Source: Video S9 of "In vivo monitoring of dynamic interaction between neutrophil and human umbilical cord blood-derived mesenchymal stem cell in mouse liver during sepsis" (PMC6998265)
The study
The authors inject human umbilical cord blood-derived mesenchymal stem cells (hUCB-MSCs) into the tail vein of mice, give lipopolysaccharide (LPS, intraperitoneal) 24 h later to induce sepsis, and image the liver of the living, anaesthetised mouse by two-photon microscopy about 6 h after LPS.

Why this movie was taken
It is one of a series of close-up views of neutrophils and hUCB-MSCs in the inflamed liver of LysM-GFP+/− mice. Green is GFP, which the paper uses to mark neutrophils; red is CellTracker CMTPX, loaded into the hUCB-MSCs before injection, so red marks these cells or material from them. Single panel. The caption does not state the treatment; the text places it in the hUCB-MSC plus LPS condition. The methods give one image stack per 60 s (1 µm steps, 40 µm depth). The printed clock, read as h:min:s, runs from 00:00:00 to 01:19:00. Scale bar 10 µm.

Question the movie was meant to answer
How do the green cells behave over time in relation to the red-labelled material and to one another?

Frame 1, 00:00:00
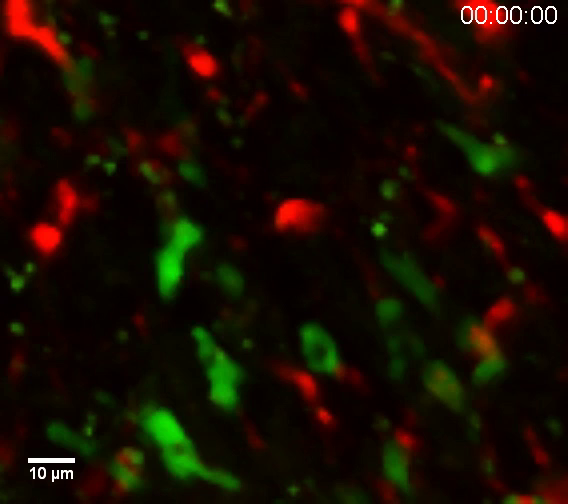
This is the sinusoidal bed of a living mouse liver about 6 h into LPS-induced sepsis. Sinusoids are narrow, slow-flow capillaries lined by fenestrated endothelium, with Kupffer cells in their lumen. In other studies, neutrophils stick in them without rolling first, then spread and crawl inside the vessel (PMC4330908). The movie asks how such neutrophils deal with material from the injected hUCB-MSCs, and with each other.

At the start, many LysM-GFP cells are already in the tissue. Several are stretched to about 15–20 µm with tapered ends, as expected of polarised or vessel-confined leukocytes rather than rounded, freely circulating ones. Many lie along a similar diagonal, probably following sinusoids. The longest, near the scale bar, could be two cells in contact. Dimmer cells may be deeper or may be monocytes, since LysM is not strictly neutrophil-specific.

CMTPX sits mostly in bodies of about 10 µm or less and in thin strands; one stouter body at the field edge is about 18 µm long. Intact MSCs are usually larger, so much of this is probably fragments or dye taken up by host phagocytes. Some GFP cells touch or overlap CMTPX, and one has a dark, GFP-poor interior, perhaps a nucleus or vacuole. One frame cannot separate uptake from overlap in depth, or show who is moving.

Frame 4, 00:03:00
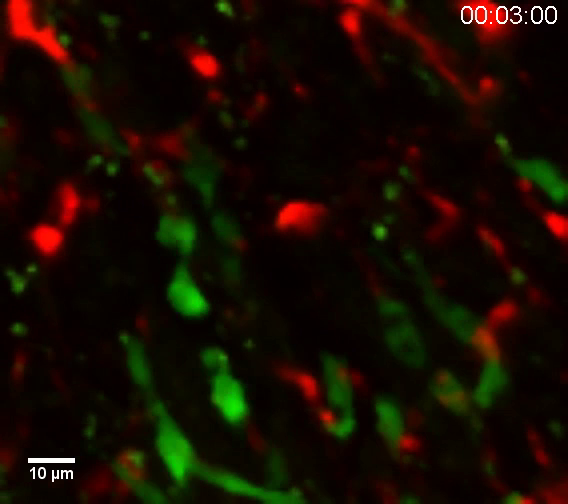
Neutrophils are crawling through a bed in which the CMTPX material stays put: over three minutes the labelled bodies hold their places while many GFP cells change shape and move. Most head the same way along the diagonal, but one near the lower right moves in the opposite direction past a CMTPX spot. This favours active, probably actin-driven crawling over carriage by blood flow. The fastest clear tracks, about 10–13 µm in 3 min (3–4 µm/min), fit crawling neutrophils.

The cell with the dark interior slides past one CMTPX spot and reaches another, bending around it without displacing either. The interior also changes as the cell bends, arguing against a rigid vacuole. Contact is therefore brief so far, with no clear uptake.

The paired bright cell thins to a neck between two lobes, either one stretching cell or two in contact. Near the scale bar, a dimmer GFP body lines up behind the long cell, possibly a follower.

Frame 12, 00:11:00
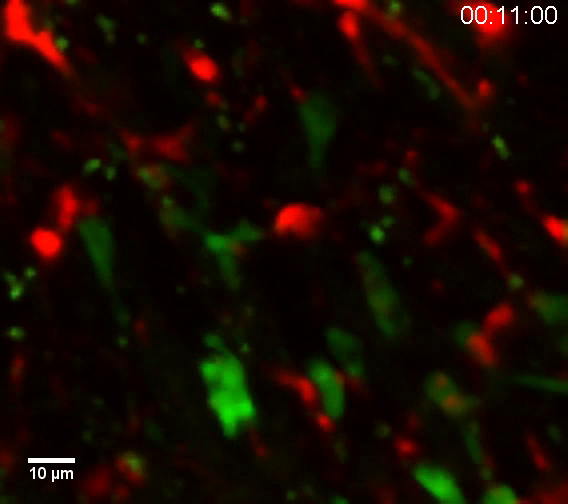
Two neutrophils have come together into a small cluster, the first neutrophil-to-neutrophil contact that lasts. The upper bright cell crawls toward its neighbour, which stays nearly in place, and touches it by about 6 min. It trails a tail roughly 20 µm long back to the dimmer lobe behind, then retracts it by 10 min. That lobe stays behind, so the earlier "paired bright cell" was most likely two cells. The delayed retraction suggests a uropod stuck by adhesion and then pulled in by contraction.

The pair persists as one lobed mass, probably adherent cells rather than fused ones, though overlap in depth could contribute. In other tissues, LTB4 and integrins drive such clustering; two cells are not yet a swarm.

At left, another neutrophil crawls the opposite way, broad end leading, to the fixed CMTPX pair at up to about 5 µm/min, arguing further against flow. Most contacts with CMTPX remain transient, but one GFP cell at lower right has stayed put with CMTPX spots overlapping it, a candidate for uptake.

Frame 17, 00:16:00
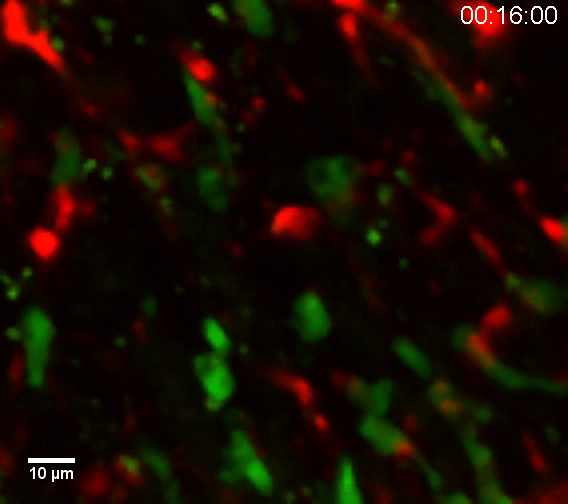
The neutrophil cluster comes apart, so its adhesion was temporary: after about eight minutes of contact it stretches, necks, and by 15 min the lower cell crawls away. The upper remainder then pinches into two lobes, either a third cell hidden in the cluster or one cell constricting. No further cells accumulated, which weakens the idea of an early swarm.

Contacts with CMTPX are also mostly passing. The left-hand neutrophil squeezes by the fixed pair and emerges beyond it (about 4 µm/min), while another leaves the short strand, rounds up and pushes out changing protrusions, probably repolarising. At upper right, a thin neutrophil tracks the long strand at perhaps 8–10 µm/min, suggesting that the strand lies along a sinusoid. None visibly carries CMTPX off.

At lower right, a neutrophil reaches a CMTPX spot, stretches past it and meets a dimmer GFP cell coming the other way. They remain close, possibly a new contact. The stationary GFP cell still overlaps its spots, so uptake there remains possible.

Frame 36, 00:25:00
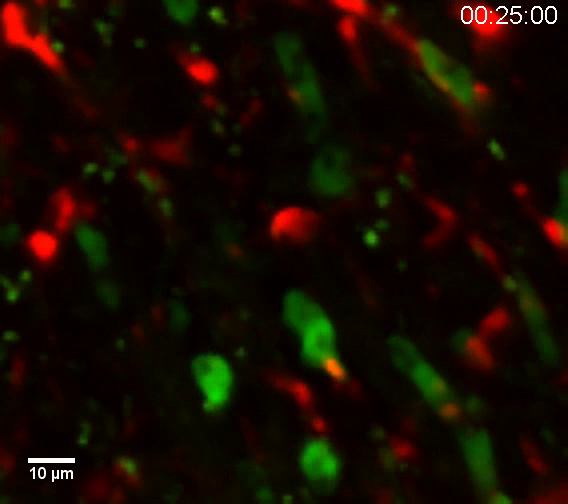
One neutrophil now travels with CMTPX material, the first clear change from passing contact to transport. The pickup itself is not seen: the compact CMTPX body is already moving when it enters the field at 17 min, in a GFP-positive process on the lower-right diagonal. It covers about 27 µm by 20 min (roughly 9 µm/min), stretching into a streak as it passes the fixed spot without dislodging it. A bright cell lies ahead, so this may be its long uropod being pulled in; a dimmer cell over the same path backs away from 21 min, so a handover is also possible. The cargo then sits at the bright cell's rear, almost pausing at 21–24 min before advancing again. Whether it was stuck to the uropod or engulfed cannot be decided at this z-resolution, and it may be a fragment rather than a living MSC.

The carrier's front meets a dimmer neutrophil at 24 min (the authors' arrow 1), and by 25 min the two overlap as one lobed mass, a new pair but not yet a swarm.

The earlier cluster's two-lobed remainder rounds into one compact body, favouring a single constricting cell. Another neutrophil follows the long upper-right strand, supporting a shared sinusoidal path, while most other CMTPX stays fixed.

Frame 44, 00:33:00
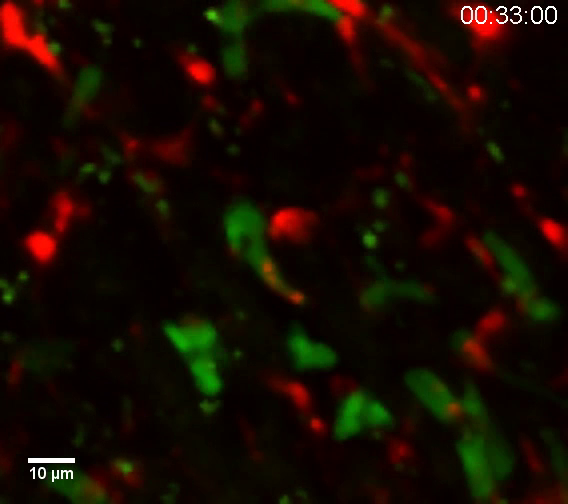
The two neutrophils separate by passing each other, and the CMTPX cargo leaves with one of them. By 28 min the paired mass splits; by 30 min the brighter cell crawls ahead with the cargo at its rear, while the dimmer one lies behind. The brightness match suggests that the original carrier kept its cargo, though a handover during overlap cannot be excluded.

From 30 to 33 min the carrier's front advances at roughly 4–5 µm/min past the large fixed CMTPX body, and its tail stretches. The cargo changes from a compact body to several spots strung along the tail, so it is deformable or divisible. Adhesion at the uropod probably resists the advancing front; internalised vesicles and sticky surface fragments both fit.

Elsewhere, contact remains selective: one neutrophil overlaps the short strand's end at 28 min, then leaves it behind, and another continues beyond the long strand. The left compact cell becomes two-lobed again, possibly because a dim neighbour has joined it, and GFP cells crowd beside the spotted cell at lower right without a clear swarm.

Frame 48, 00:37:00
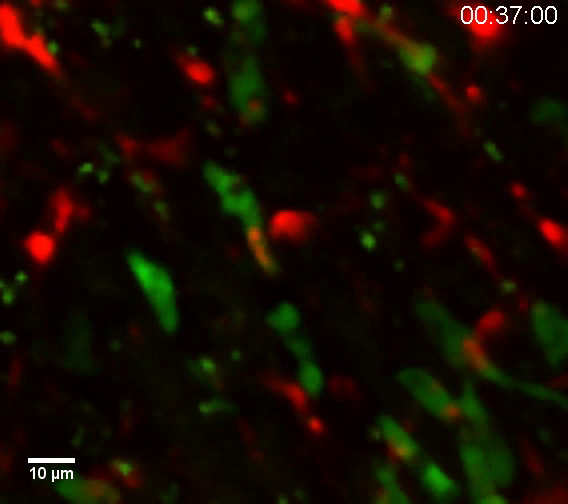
The carrier's progress becomes stepwise, with the cargo-bearing uropod probably acting as an anchor. It pulls its tail in by 34 min, compacting the strung-out spots into one streak. The rear then stays almost stationary beside the large fixed CMTPX body while the cell thins, and the front pushes ahead again only at 36–37 min. Retained through contraction and re-stretching, the cargo is firmly bound or engulfed.

The left two-lobed mass resolves into one wedge-shaped neutrophil crawling away at about 4 µm/min, leaving dim GFP material behind. The lower pair also separates, its members crawling the opposite way past a CMTPX spot that stays put. Neutrophils at right move that way too, one leaving its CMTPX contact and a dimmer one reaching the hooked body. Such opposing traffic argues against a single shared chemotactic target.

Another neutrophil follows the long strand at about 5 µm/min, then rounds up. The central cell becomes dumbbell-shaped, either constricting or two cells parting.

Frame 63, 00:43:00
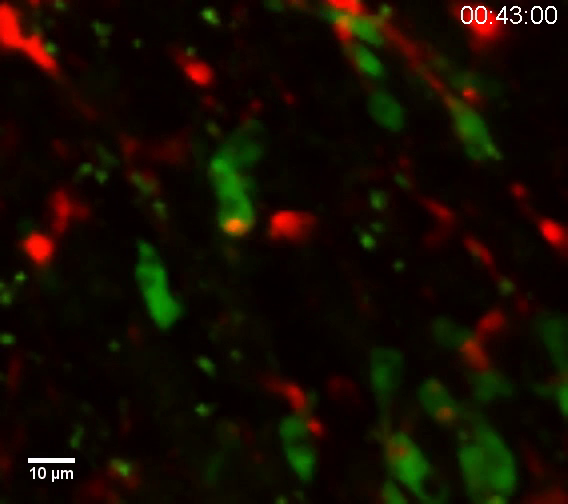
The cargo carrier meets another neutrophil and stalls, but keeps its CMTPX. The carrier first draws its cargo-bearing tail about 9 µm up past the large fixed body by 39 min. A dimmer GFP cell crawls in from above and by 40 min touches the carrier's front (the authors' arrow 2). The carrier bends, then shortens, and its rear slips back about 3 µm by 43 min, when the strung-out cargo has become one compact body in a rounded, broadened end. The front has probably stopped pulling; the cell may be beginning to repolarise. The tight retention favours engulfment but does not prove it. The two cells still touch, with no sign of swarming.

The left neutrophil also stalls, rounding up and then broadening at its former rear, probably repolarising. The dumbbell resolves into one compact body that has slid about 20 µm past the short strand without removing it, favouring a single constricting cell.

At upper right, the strand-following neutrophil advances at 4–5 µm/min, then slows beside the strand's far end. Other GFP cells file along a diverging path, perhaps a sinusoidal branch.

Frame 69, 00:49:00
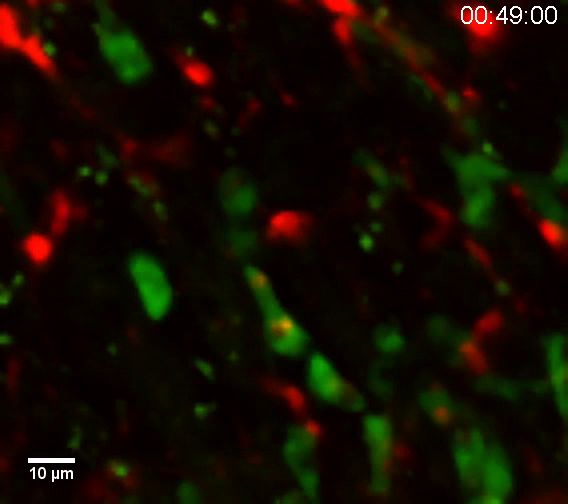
The cargo carrier reverses direction and leaves its partner, taking CMTPX with it. From 44 min it pushes a new front out past the rounded cargo-bearing end, its former rear, and crawls back at about 6 µm/min. A neck stretches behind until the dimmer neutrophil is left beside the large fixed body at 48 min. The cargo becomes a main body in the broad cell body behind the new front plus a spot in the tail. Its persistence through a polarity switch, no longer only at the rear, strengthens the case for engulfment over uropod sticking, though a handover during overlap remains possible.

The carrier stalls at 48–49 min as another neutrophil nears its front, having crossed over a dim CMTPX body; whether that cell took any is unclear.

At upper right, GFP cells on the path I called diverging instead stretch toward the strand-follower, touch it by 45 min and merge into one lobed mass, so the paths reconverge. The left neutrophil keeps changing shape in place, and another arrives along the upper-left diagonal.

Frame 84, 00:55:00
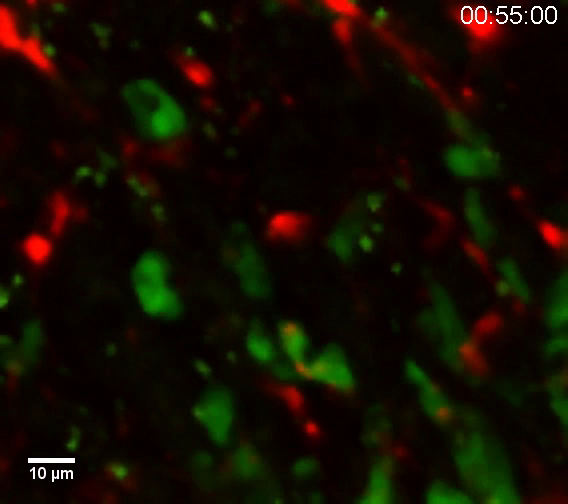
The cargo carrier and the oncoming neutrophil now collide and stay together (the authors' arrow 3). They touch by 50 min, become an irregular many-lobed mass by 52 min, with a dimmer GFP cell at its far edge, and are loosening by 55 min. The left lobe may be the oncoming cell sliding past. The other two lobes share a thin neck that holds a CMTPX streak, with a second spot behind, so this is probably the carrier squeezing forward and deforming its cargo. The streak advances only about 2 µm/min, suggesting that contact slows the carrier. Fainter CMTPX in the leading lobe could mean sharing, but overlap in depth prevents a firm call.

The arrow 2 partner crawls after the carrier without reaching it, and the upper-right cluster breaks back into single file, so neither group has become a sustained swarm. Below the carrier, a neutrophil leaves its CMTPX spot behind, so transport remains exceptional. The upper-left arrival advances about 12 µm and reveals a GFP-poor interior without CMTPX, perhaps its nucleus or a vacuole.

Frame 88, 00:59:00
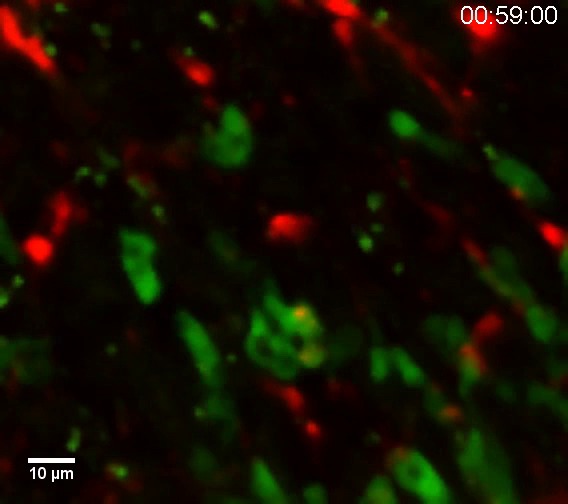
The collision has grown into a compact group of probably three or more neutrophils, about 20 µm across, and the CMTPX cargo turns back inside it. The main cargo is pushed about 5 µm ahead into the carrier's leading lobe at 56 min, then moves back about 11 µm by 59 min as that lobe withdraws and the mass gathers in. The arrow 2 partner meanwhile stretches down and joins by 57–58 min, so it does reach the carrier after all. GFP-poor pockets in the mass may be nuclei, vacuoles or gaps between cells. Two CMTPX spots stay on one side with GFP around them, pointing to split cargo or spots in two cells; transfer remains unproven.

Recruitment is local, not field-wide. A neutrophil below crawls up beside the group at about 4 µm/min, so far without joining, and the upper-left cell heads its own way at a similar speed, leaving diffuse CMTPX behind. At upper right, the former file splits in opposite directions. This resembles a small, possibly early cluster, not a full swarm.

At lower right, one GFP cell stretches away from its CMTPX spot, which stays put, weakening the case for uptake there.

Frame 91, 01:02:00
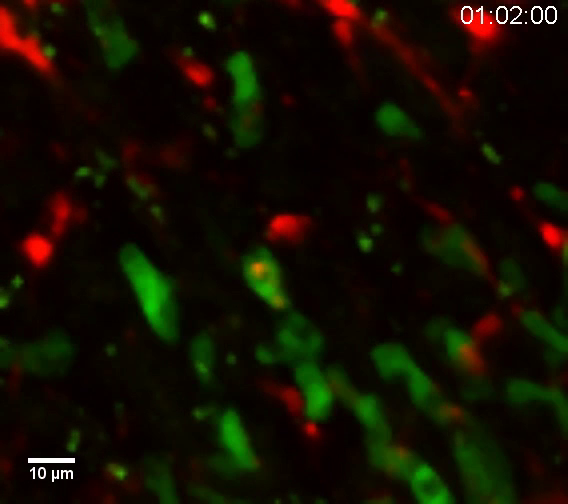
The compact group breaks up within three minutes, so the possible early cluster was another temporary contact rather than the start of a swarm. The carrier, whose cargo was already moving back, crawls out of it toward the large fixed CMTPX body, probably completing its second reversal. It covers about 6 µm in the first minute but only about 2 µm in the last, and a thinning neck links it to a dimmer neutrophil behind. A brighter neutrophil stretches the opposite way and reaches the fixed CMTPX chain below.

Both mobile spots leave with the carrier, favouring split cargo in one cell over transfer. The larger spot now has GFP all around it, as a phagosome would, though overlap in depth remains possible.

The neutrophil that had crawled up beside the group bypasses it and meets the left cell, and the two overlap as one body about 23 µm long. Others file along the lower-right diagonal. The upper-left cell stretches upward across a faint CMTPX strand that lay there before it arrived and has not moved, so this is probably overlap rather than cargo. A right-hand cell likewise leaves its spot behind.

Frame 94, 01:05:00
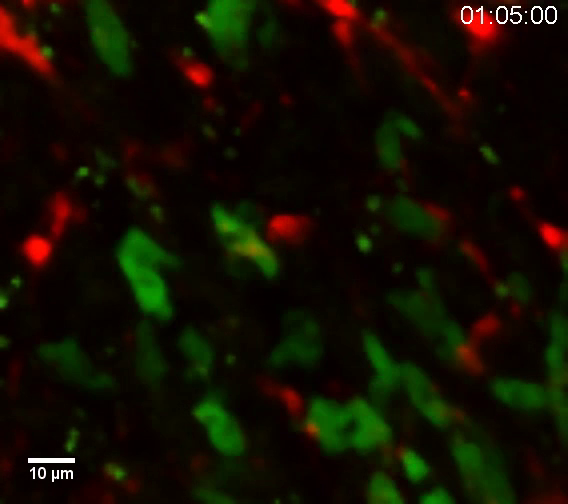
The carrier keeps its CMTPX while crawling past the large fixed body, but the cargo changes form again. Its link to the dimmer neutrophil breaks by 64 min. The cell covers about 3 µm/min and lengthens obliquely; two spots become at least three by 63 min, then mostly a diffuse central streak. This fits soft or subdivided material, probably in vesicles, squeezed as the cell deforms; a digestive process is possible but not shown. The fixed body stays put, so contact again brings no visible pickup.

Below, the bright neutrophil at the fixed CMTPX chain meets another from the neighbouring file by 64 min. They form a lobed pair about 17 µm wide around a GFP-poor gap, covering the edge of the chain's end spot: a new local contact, not a swarm. The left overlapping body shows two side-by-side lobes at 63 min, supporting two cells that remain together.

The upper-left neutrophil crawls on at 4–5 µm/min, leaving in place the faint CMTPX strand it had been covering, so crossing label is again not the same as taking it up.

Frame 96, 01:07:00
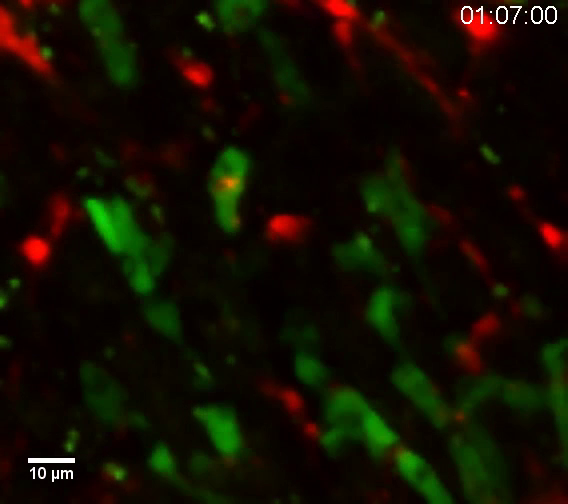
The carrier breaks away from the large fixed CMTPX body and speeds up, taking its cargo along. Its centre advances about 5–6 µm/min, against roughly 3 before, perhaps because contact no longer holds it back. As the cell shortens and thickens, the diffuse streak condenses into a compact central spot with GFP on both sides, while a fainter spot sits near the rear. A central position during fast crawling fits phagosomal cargo better than material dragged at the uropod, though depth overlap remains possible. The fixed body is left unmoved.

The left pair crawls toward the fixed CMTPX pair, its front covering about 5 µm/min, and still shows two side-by-side lobes. A dim neighbour touches its rear by 66 min and probably overlaps it by 67, while another follows with a thin tail, so a small moving group is forming.

Below, the lobed pair spreads across the chain's end spot at 66 min, then withdraws without removing it, so contact again brings no pickup.

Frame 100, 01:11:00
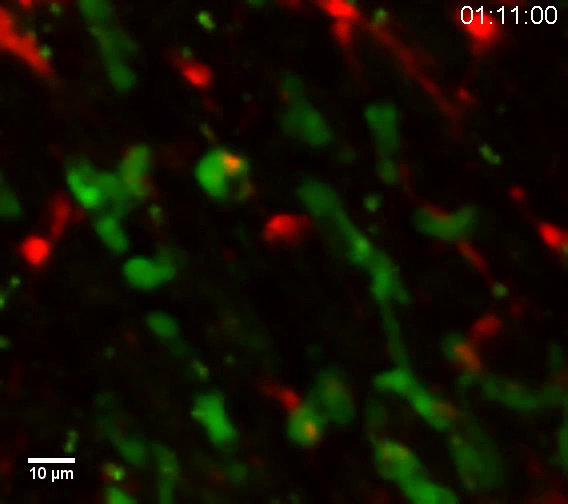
The carrier ends its run and rounds up, still holding CMTPX. By 68 min its main cargo has moved about 6 µm into the broad leading end, while a weaker spot trails in the dim rear. The cell then stalls, and by 71 min the rear draws in, leaving a body about 11 µm across. Cargo at the front again argues against simple uropod sticking. The GFP-poor pocket beside it could be a vacuole, the nucleus or a gap behind the retracting tail.

At the lower chain, a neutrophil now surrounds the fixed end spot with GFP by 71 min. This is a new candidate for engulfment, but the spot has not moved and could simply be overlapped in depth.

The left moving group did not hold: the dim neighbour separates by 69 min and crawls back, and the follower stalls. The pair spreads into several lobes beside the fixed CMTPX pair. To the right, neutrophils line up end to end for over 50 µm, probably along one sinusoid.

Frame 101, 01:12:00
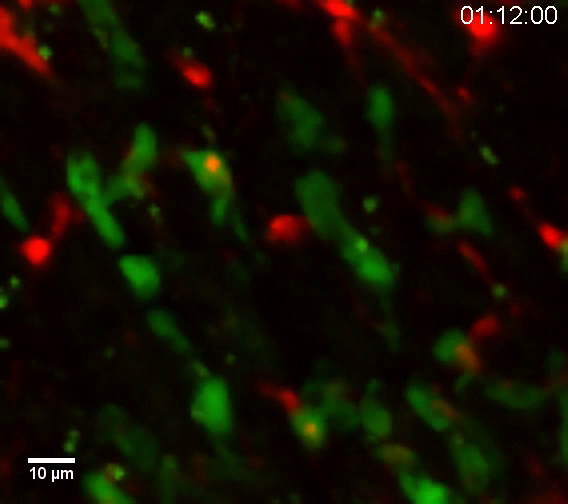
The carrier ends its brief pause by repolarising, and its CMTPX stays with it. In one minute the rounded cell draws out a pointed end on the side it had been heading and two thin processes about 8 µm long behind. These could be a forked, adherent rear, a second front being tested, or a dim neighbour. The main cargo shifts about 4 µm and becomes a compact spot with GFP all around it, again favouring a phagosome. The earlier GFP-poor pocket has gone, so it was probably a transient gap between folds of the cell rather than a stable vacuole.

The end-to-end line breaks at its thin neck. The upper part draws in, and its broad end lies against the large fixed CMTPX body, which does not move. At left the lobed pair sorts into one cell about 20 µm long with a neighbour still touching its side. At the lower chain, GFP still rings the end spot, but its unchanged position leaves engulfment open.

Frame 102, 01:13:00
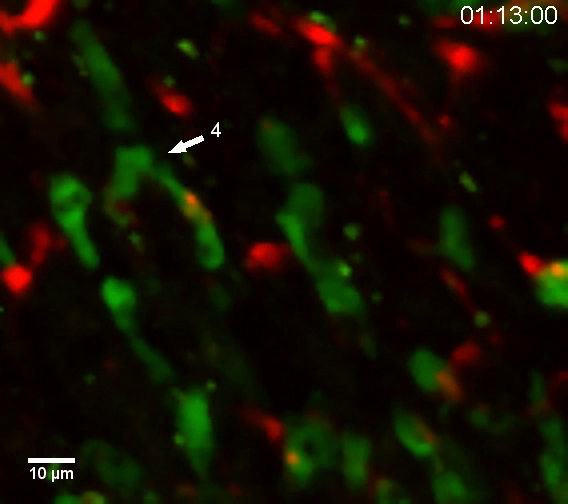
The carrier forms a new contact with the neutrophil on its left (the authors' arrow 4) while stretching between two ends. Once whole-field drift is discounted, the carrier's pointed front and a broadening lobe of that neighbour each extend about 3–4 µm until they meet. The neighbour has also let go of the elongated left cell, so it exchanges one contact for another.

The carrier is now about 25 µm long, and a rounded lobe replaces its two thin rear processes. Cytoplasm has probably flowed there, which favours a competing front over a retracting rear, although a dim neighbour could contribute. The cargo moves only about 2 µm and is drawn into a streak in the narrow waist, as deformable internal material would be; overlap in depth remains possible.

At the lower chain, GFP has shifted to one side around a GFP-poor pocket, leaving the unmoved CMTPX spot at its edge, which weakens the case for engulfment there.

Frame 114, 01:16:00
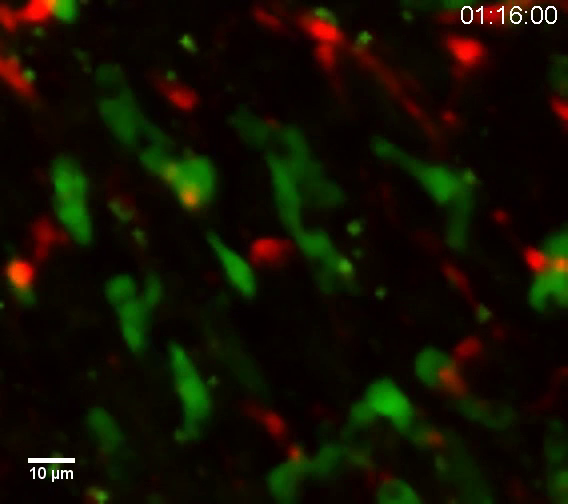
The arrow 4 contact rearranges, and a GFP cell without CMTPX separates while the cargo stays with the other part. By 74 min GFP gathers toward the left contact, leaving a compact CMTPX spot in the waist and a thin process that now reaches about 9 µm beyond the former rear lobe. By 75 min that process has broken from the cargo-bearing part, and its far end has become a small teardrop-shaped neutrophil, tail pointing back toward the cargo, which thickens by 76 min as the cargo-bearing part rounds up. The parting by stretch and thread suggests that the rear lobe I took for a competing front was a second cell, though a neighbour emerging from another depth could contribute.

The main cargo barely moved. A weaker second spot lies at the junction with the GFP cells above, which now include the elongated upper-left cell, advanced and linked in a chain. Split cargo or sharing both fit.

At the lower chain, GFP withdraws and exposes the unmoved end spot, so engulfment there is unlikely. At upper right, a neutrophil probably stretches past the long strand to meet a dimmer one.

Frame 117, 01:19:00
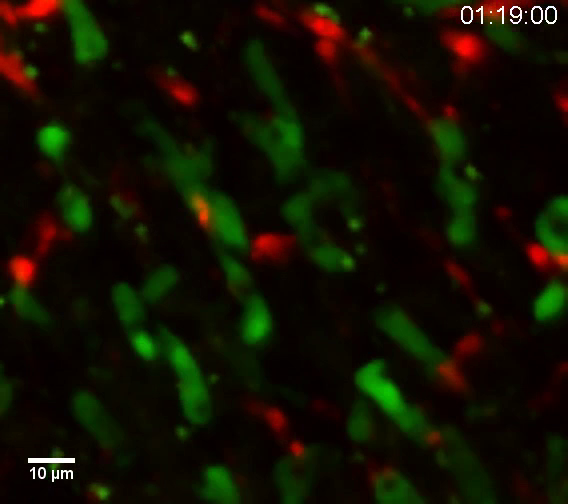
The cargo-bearing group starts moving again, but it is less clear which neutrophil holds the CMTPX. The leading GFP body stretches and advances about 4 µm/min. By 79 min it reaches the drawn-out rear of the teardrop-shaped neutrophil, which has crawled ahead at a similar speed. The cargo stretches into a beaded streak, then shortens, moving only about 4 µm. It now lies along the leader's flank beside a dimmer GFP cell, so it may be in the carrier's edge, in that neighbour or between them; this weakens my case for a central phagosome.

Other groups loosen: the three-lobed mass at left resolves into three bodies, probably separate neutrophils, and the brightest crawls to a new neighbour. The upper-left body draws into two lobes joined by a thread, probably a pair parting.

Fixed CMTPX still stays put as neutrophils leave it. Over 79 min, neutrophils repeatedly meet and part without a sustained swarm, and clear CMTPX transport is rare.

